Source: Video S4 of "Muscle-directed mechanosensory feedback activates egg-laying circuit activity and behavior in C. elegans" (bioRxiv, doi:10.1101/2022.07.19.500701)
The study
The authors inject buffer into the gonad of immobilised adult worms to mimic the pressure and stretch of egg accumulation, and record calcium in cells of the egg-laying circuit.

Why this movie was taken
It is the example recording for the VC motor neurons, in an otherwise wild-type adult hermaphrodite (lite-1, lin-15 reporter background) in halocarbon oil on an agarose pad. VC neurons express GCaMP5 and mCherry; their ratio is shown in colour (blue low, red high calcium) over brightfield. Not every VC cell is always in view or in focus. The needle enters the gonad from the dorsal side. Red trace: VC calcium; white bar: the 3 s injection; triangle ("Eggs"): any egg release. Recorded at 20 frames per second with a 20x objective; playback speed and scale not given.

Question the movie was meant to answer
Does calcium in the VC neurons change around a gonad injection, and if so when and where, and how does any change relate in time to egg release?

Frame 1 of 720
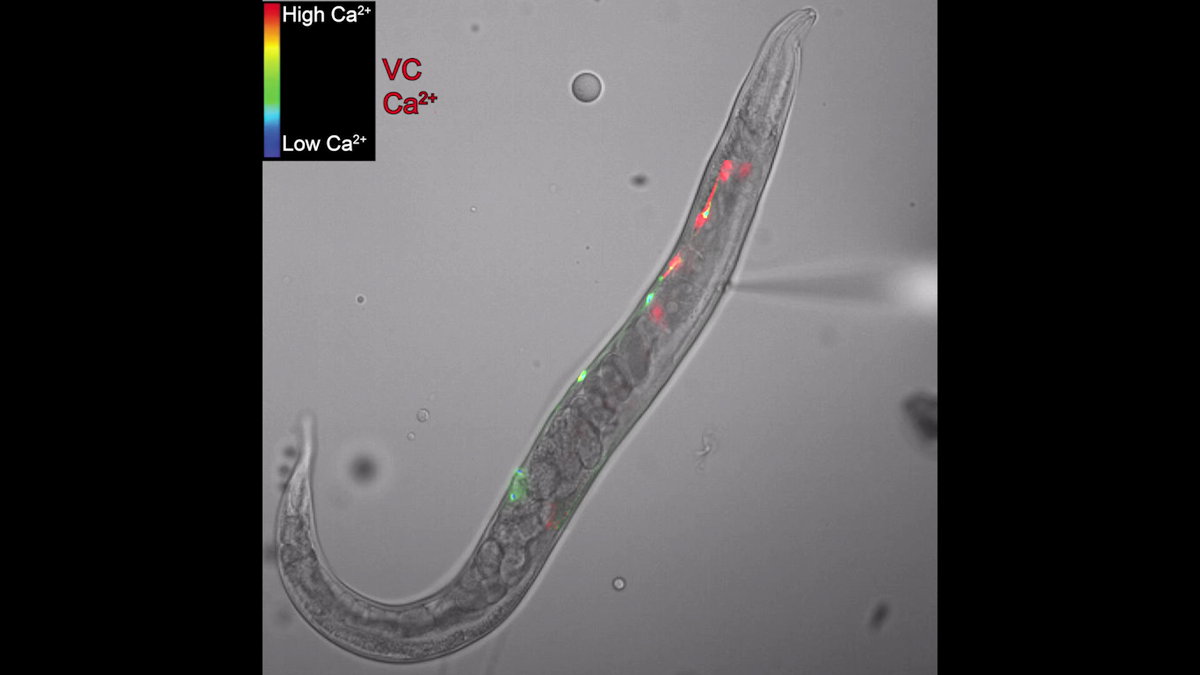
The VC neurons belong to the circuit that lets an adult hermaphrodite release eggs. From other work, all six are cholinergic motor neurons of the ventral cord. VC4 and VC5 flank the vulva and synapse onto the vm2 vulval muscles, which open it, while VC1-3 and VC6 mainly contact ventral body wall muscles [PMC5142809]. The serotonergic HSNs promote egg laying, and uv1 cells signal back when eggs pass. VC activity accompanies every egg release in behaving worms [PMC5142809], so VCs could respond to stretch, to muscle movement, or to synaptic input. Injection mimics egg pressure and asks whether filling alone engages them, and whether any calcium rise precedes, accompanies or follows egg release.

Here the circuit appears quiet but loaded. Embryos pack the uterus on both sides of the mid-ventral vulva, and none has visibly emerged. At the vulva, two low-ratio spots, probably the VC4 and VC5 cell bodies, sit within a low-to-intermediate patch of vulval processes. More anterior VCs probably account for the discrete low-to-intermediate spots along the ventral cord. High-ratio patches toward the head, and a fainter one dorsal to the vulva, already exist before injection. Several lie off the cord; they may be other cells, gut signal or ratio noise, so I would not read them as evoked VC activity. The needle meets the dorsal body wall anterior to the vulva, with no injection marked yet.

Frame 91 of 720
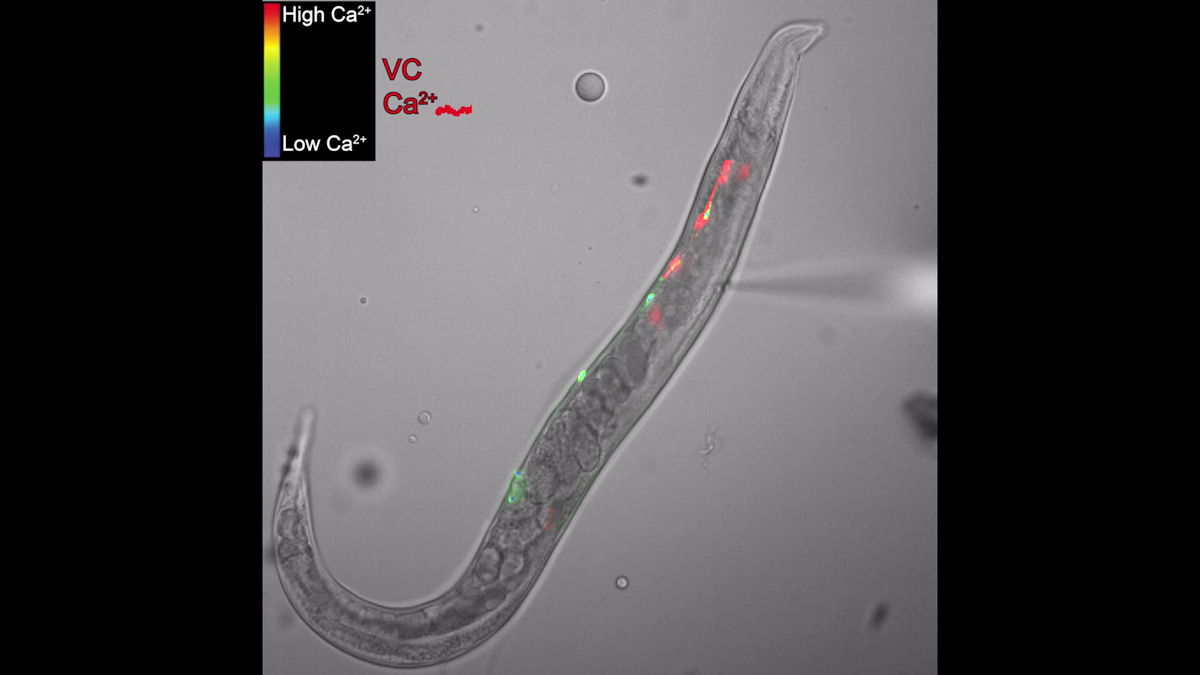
The VC neurons stay at rest through this interval, giving a baseline before any injection. The two presumed VC4 and VC5 cell bodies keep their low ratio beside the vulva, the surrounding processes hold a low-to-intermediate ratio, and the calcium trace shows only small ripples that I would not call transients. No injection or egg release is marked, and the embryos keep their arrangement in the uterus.

The worm is not fully still: its head tip bends dorsally and its tail shifts slightly, so some body muscles still work without any visible VC response. These movements are remote from the vulva, so they do not test whether local vulval muscle contraction or stretch excites VC4 and VC5. The existing egg load is evidently not enough to drive a visible VC transient here, probably because the vulval muscles are also quiet, though their calcium is not recorded. The high-ratio anterior patches persist almost unchanged, which fits steady background better than brief neuronal firing.

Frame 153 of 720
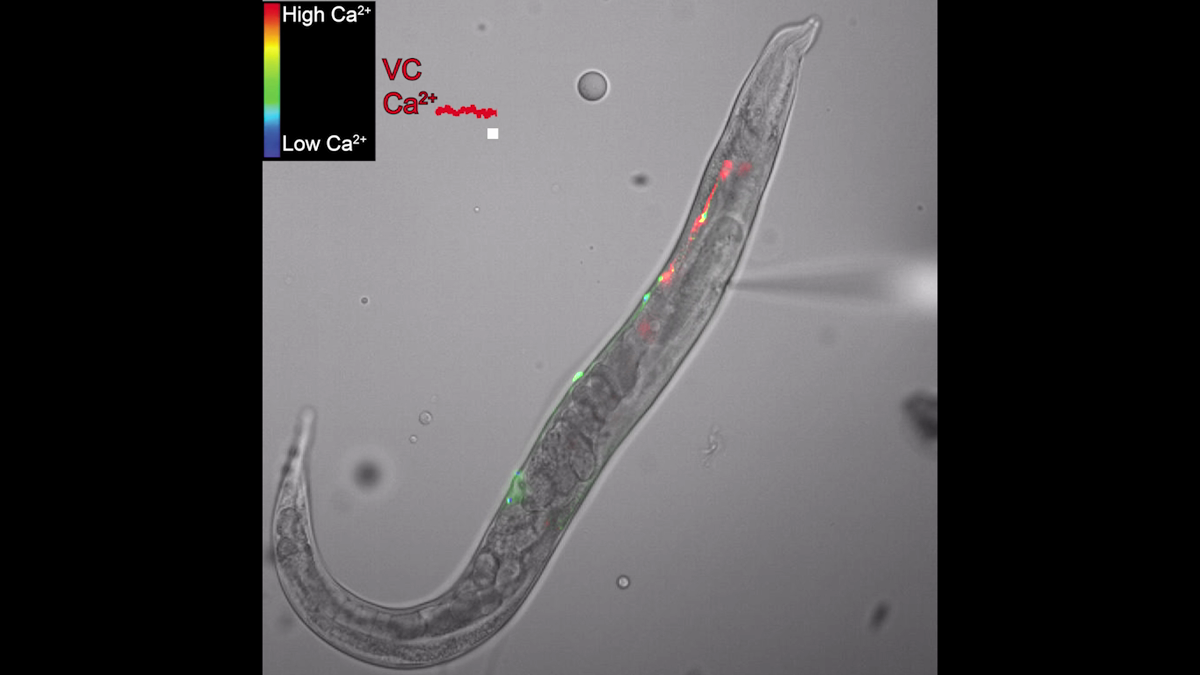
The injection has begun and the anterior gonad is filling, but the VC neurons have not yet responded. As the injection mark appears and lengthens, the gonad arm beside the needle swells into a long sac with a rounded end toward the head. A clear zone also extends along the dorsal side toward the uterus, where the nearest embryos are nudged slightly ventrally and toward the vulva. Buffer is probably inflating the arm first, with pressure then passing through the proximal gonad to the uterus.

VC4 and VC5 keep their low ratio, the vulval processes stay low to intermediate, and the trace remains within its baseline ripple. The more anterior VC cells shift with the body wall without a clear ratio rise, so this early displacement is not enough to excite them. The vulval region has barely deformed, so local stretch there is still untested. No egg release is marked. The high-ratio anterior patches are pushed aside and slightly narrowed, probably passively.

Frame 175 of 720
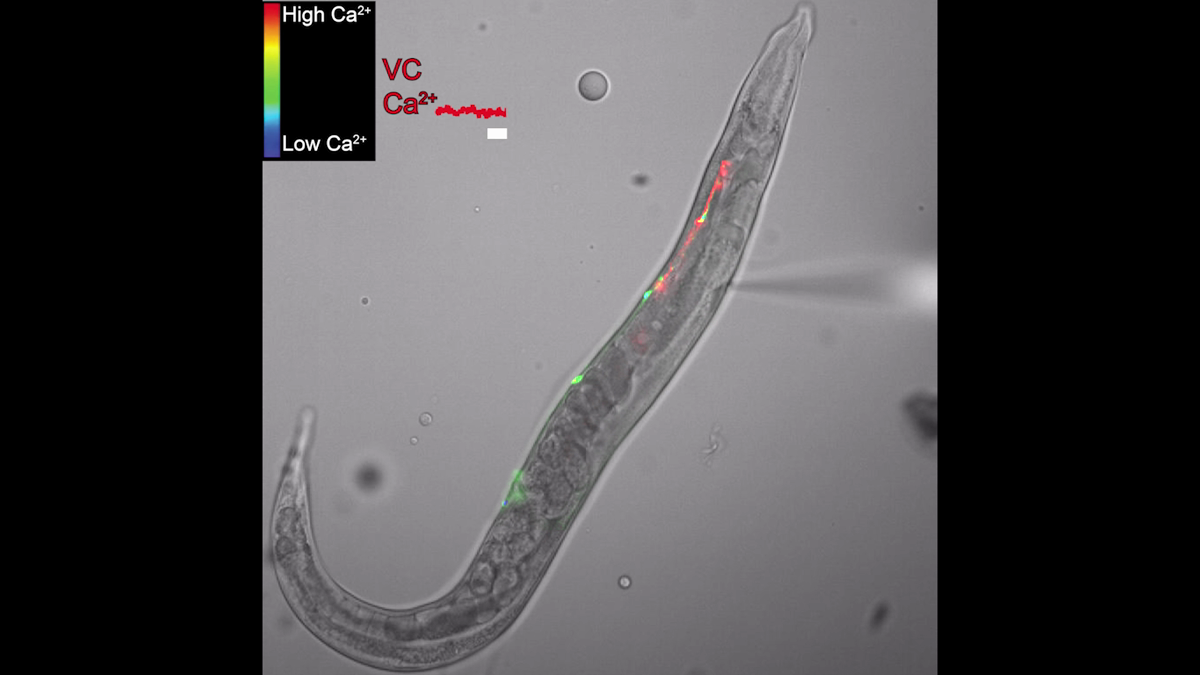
The injected fluid is now loading the uterus as well as the gonad arm, and it starts to stretch the vulval region, yet VC calcium stays at baseline as the injection mark lengthens. Near the needle, the swollen tissue bulges further toward the head. A clear dorsal band runs toward the uterus, and embryos on both sides of the vulva are rearranged, with those behind it nudged slightly tailward. Pressure is therefore probably reaching past the vulva along the continuous uterine lumen. The presumed posterior VC4/5 cell body is carried tailward while the anterior end of the vulval patch stays in place, so the span between the two cells is now roughly a fifth longer than at rest.

The vulval processes remain low to intermediate. The presumed anterior VC4/5 cell body no longer stands out as a low-ratio spot, while its partner remains; with a flat trace, a focus shift is likelier than activation. The VC cells further forward show no sustained rise. Filling and this degree of vulval stretch have thus not yet excited the vulval VCs, which could need greater stretch or vulval muscle contraction. No egg release is marked. One high-ratio off-cord patch near the head fades as tissue is displaced, supporting a non-VC source.

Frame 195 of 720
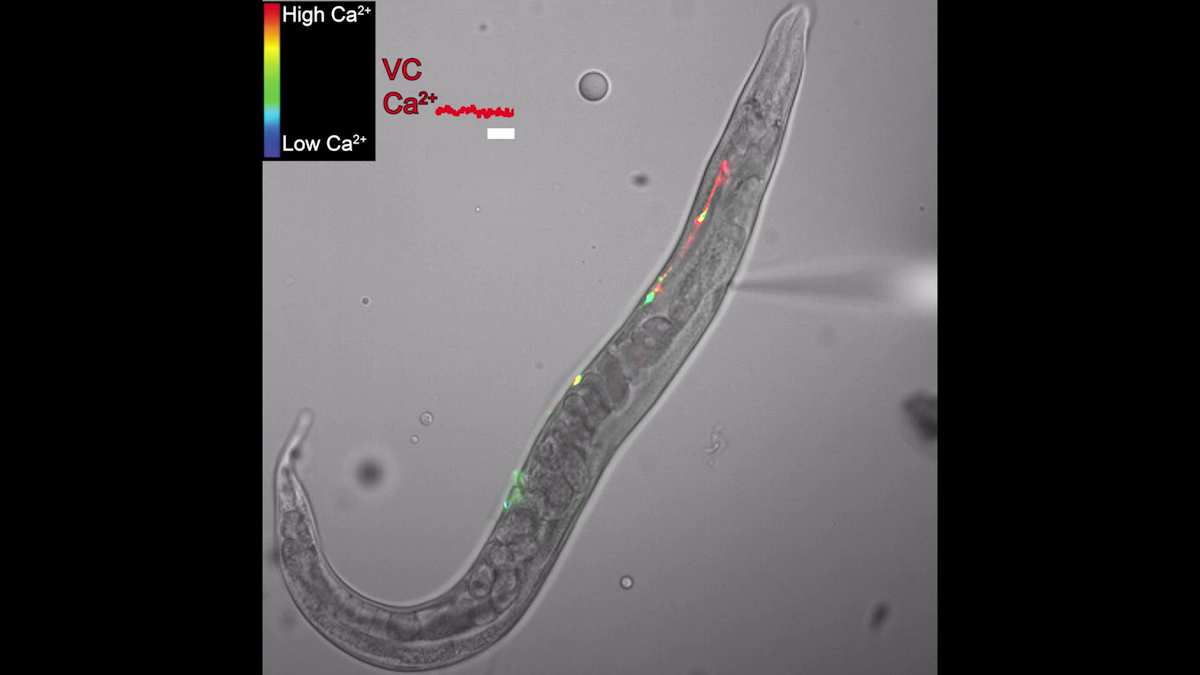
The vulval region goes on stretching while its own VC processes remain at rest, but one VC cell further forward has begun to respond before the injection ends. This cell, probably VC3, sits on the ventral cord between the needle and vulva. Over roughly the last half second its ratio climbs smoothly from about two-fifths to two-thirds of the displayed range. The cell keeps its size while it does so, which makes a real calcium rise likelier than a focus error. Stretch of the cord or synaptic input could drive it. The trace stays flat, so it probably reflects mainly the vulval cells.

The presumed anterior VC4/5 cell body reappears faintly with a low ratio, supporting the earlier focus explanation. It and its posterior partner now lie about a quarter farther apart than at rest, so the vulval VCs are being strained, by uterine pressure or by vulval muscle contraction, before their calcium rises. No egg release is marked.

Near the needle, rounded oocytes or embryos become clearer in front of the packed ones, consistent with the filling gonad and uterus shifting their contents. The tail then kinks abruptly, probably because posterior muscles contract; its cause is unknown.

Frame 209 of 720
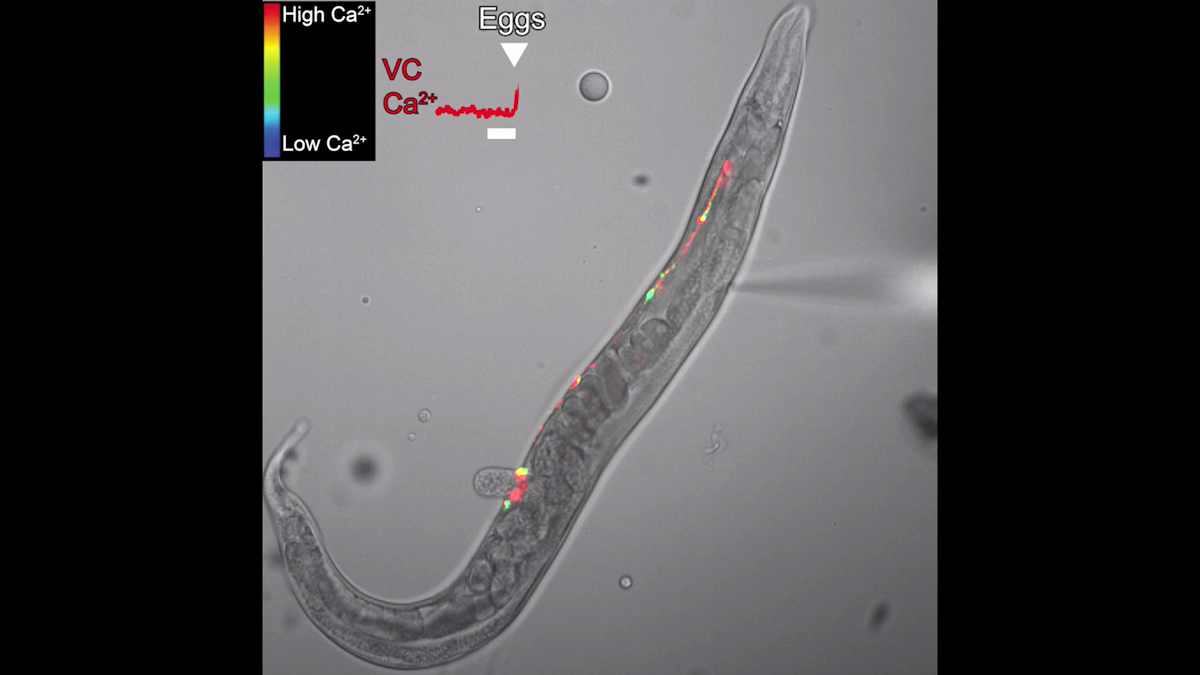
The vulval VC neurons now fire strongly and the worm releases its first egg, with calcium rising about a fifth to a quarter of a second before the egg emerges. The vulval processes of VC4 and VC5 climb first at the vulva, from low-intermediate to the top of the ratio range within a few frames, as the injection mark reaches its final length. The presumed anterior cell body follows to intermediate-high, while its posterior partner reaches only intermediate. Only then does an embryo emerge, its inner end still against the vulva, with the VC trace still rising.

Emergence of the egg therefore cannot have started this transient, although an embryo already pressing into the vulva from inside could have. The order resembles behaving worms, where VC calcium peaks about 0.1 s before egg release [PMC5142809]. Filling probably reached a threshold at which stretch, vulval muscle contraction or synaptic input excited the VCs; without muscle recordings, these remain unresolved. Fast calcium entry near synapses in thin processes could explain their lead over the cell bodies.

High-ratio points also appear along the ventral cord between presumed VC3 and the vulva, and VC3 itself rises further, continuing an increase that began about half a second before the vulval processes changed. The patches nearer the head change little.

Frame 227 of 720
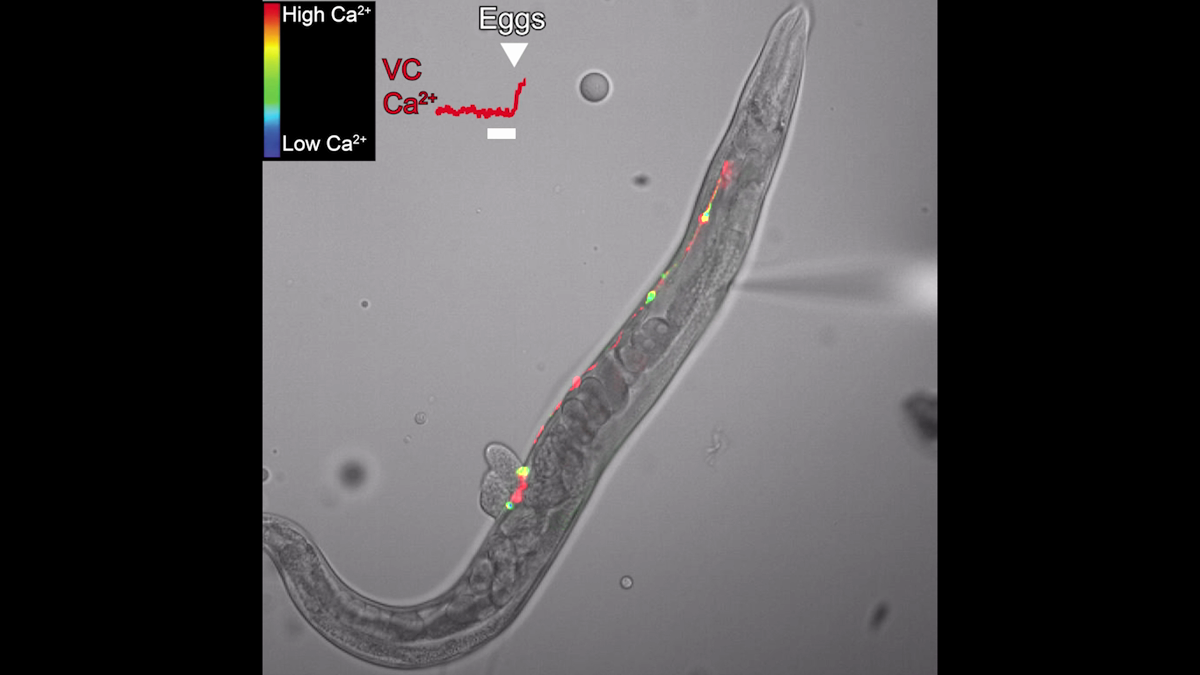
The VC neurons keep calcium high after the injection ends, while the worm releases a second egg about half a second after the first. The injection mark no longer lengthens, yet the trace goes from its steep rise to a slower climb. Slow GCaMP5 decay could hold a signal up but not raise it, so calcium entry probably continues. Residual pressure, vulval muscle contraction or synaptic drive could sustain it, and egg passage may now contribute.

The second embryo pushes the first aside and stays with its inner end at the vulva, and the first then folds back against the body; no third egg shows before release pauses. The vulval processes stay near the top of the range throughout, so VC calcium does not fall as an egg clears the vulva.

Activity also strengthens along the cord: presumed VC3 becomes uniformly high and neighbouring processes form a more continuous high-ratio line. The presumed posterior VC4/5 cell body keeps a low-ratio centre within an intermediate rim, so the response is uneven between cells or compartments. The tail swings away, probably through posterior muscle activity.

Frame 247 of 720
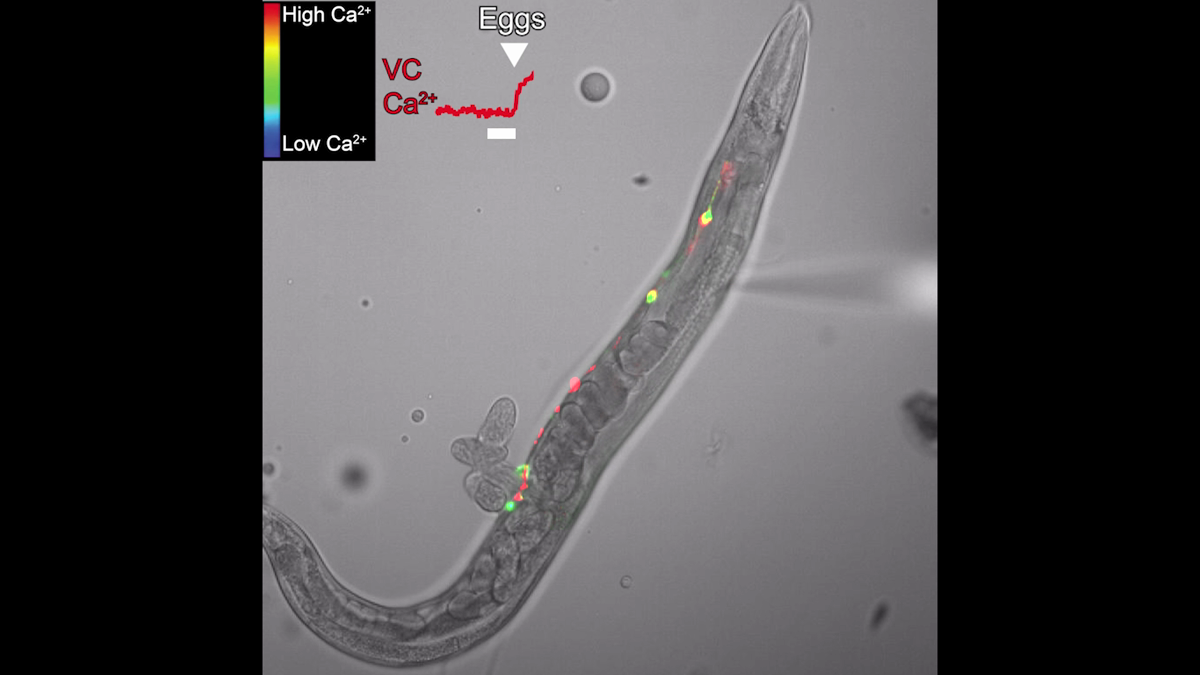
The worm keeps expelling eggs one at a time after the injection has ended, while VC calcium climbs slowly without a matching spike for each egg. The contents beside the vulva shift, and a third embryo then slips out and pushes its predecessor away. Release pauses for about two-thirds of a second, then a fourth egg emerges and the cluster jumps outward again. The intervals between eggs are similar, about half to two-thirds of a second. Uterine tissue next to the vulva rearranges as it empties, so stored pressure and probably repeated vulval muscle contraction are driving expulsion without further injection.

The vulval processes of VC4 and VC5 stay near the top of the ratio range through the pause, so VC calcium outlasts individual egg passages. Their high-ratio patch narrows at both releases, more likely because the vulva deforms than because calcium falls, as the trace keeps rising. The presumed posterior cell body briefly loses its low-ratio centre as the vulva deforms and the focus softens. VC3 stays high, and the next cell toward the head begins to rise from low-intermediate toward intermediate-high, although focus could contribute.

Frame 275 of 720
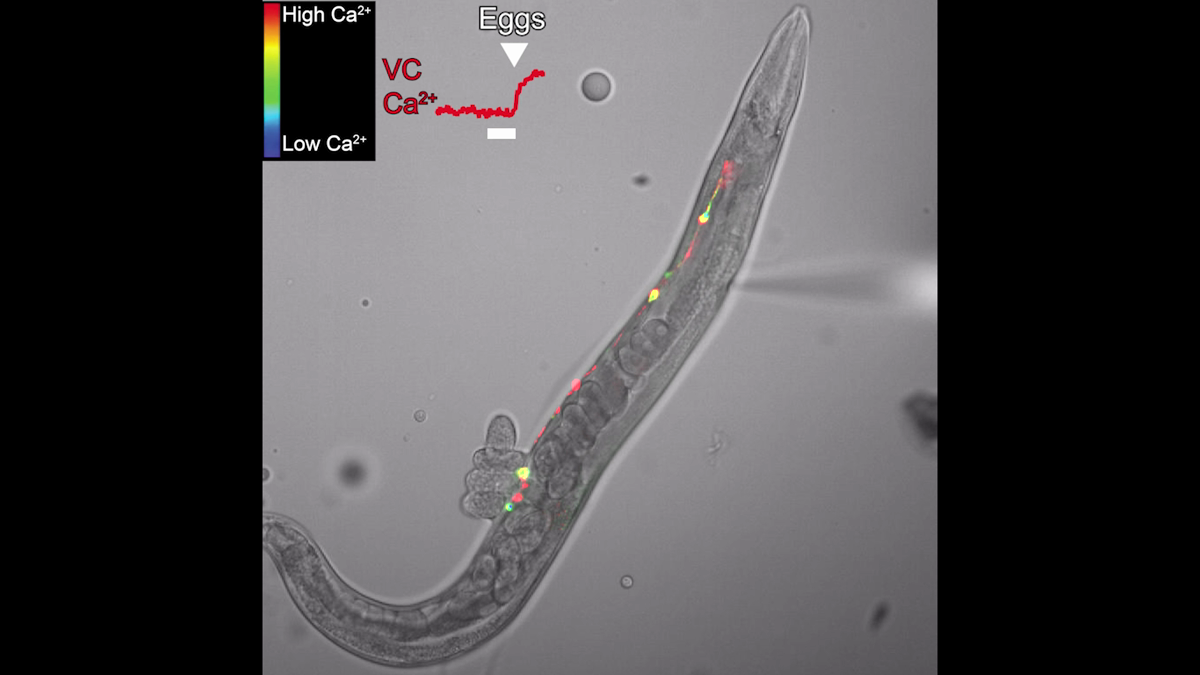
Egg release stops while the VC neurons hold their calcium high, so the sustained signal does not need eggs to keep passing through the vulva. Early on, the last of at least four embryos clears the vulva and the eggs settle into a compact stack against it. After that neither the stack nor the uterine contents change much, although embryos remain on both sides. The pressure has probably fallen too low, or the vulval muscles have relaxed too far, to push out more.

The trace levels off at a little over three-quarters of its eventual scale. Continued calcium entry probably balances clearance, driven by residual stretch or synaptic input, while slow GCaMP5 decay could help hold it up. The vulval processes and VC3 stay high. The next cell toward the head, probably VC2, keeps climbing to intermediate-high as the focus recovers, so the response is still spreading, slowly, along the cord. The presumed anterior VC4/5 cell body becomes rounded and distinct again at an intermediate-high ratio, probably as the vulval tissue recoils.

Its posterior partner regains a low-ratio centre with a low-intermediate rim, so its change during the last release was deformation or focus.

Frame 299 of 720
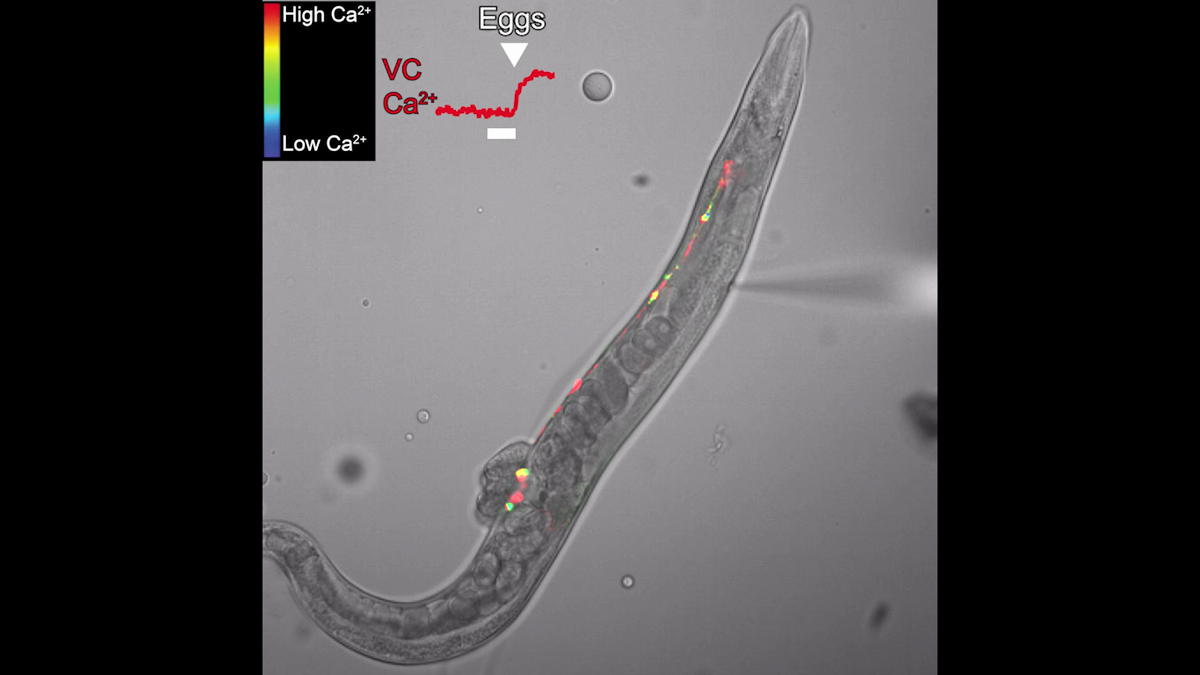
The worm lays no further visible eggs, while the VC neurons keep calcium close to its peak, with only a slight sag at the end of the trace. Calcium entry is probably just falling behind clearance, but the dip is small and could still be ripple. The vulval processes of VC4 and VC5 and presumed VC3 stay high, and the presumed posterior cell body stays low to intermediate, so the uneven response persists.

The laid embryos fold against the vulva: the outermost one tips toward the body and the loose stack becomes a compact, smooth-edged clump. This is probably passive, with surface tension drawing together eggs wetted by uterine fluid or buffer in the oil. VC calcium does not jump as they fold, so the movement outside gives no sign of driving the neurons.

Many embryos remain in the uterus and its contents settle only slightly. High VC calcium is therefore not sufficient to expel more eggs now; vulval muscle state remains unknown.

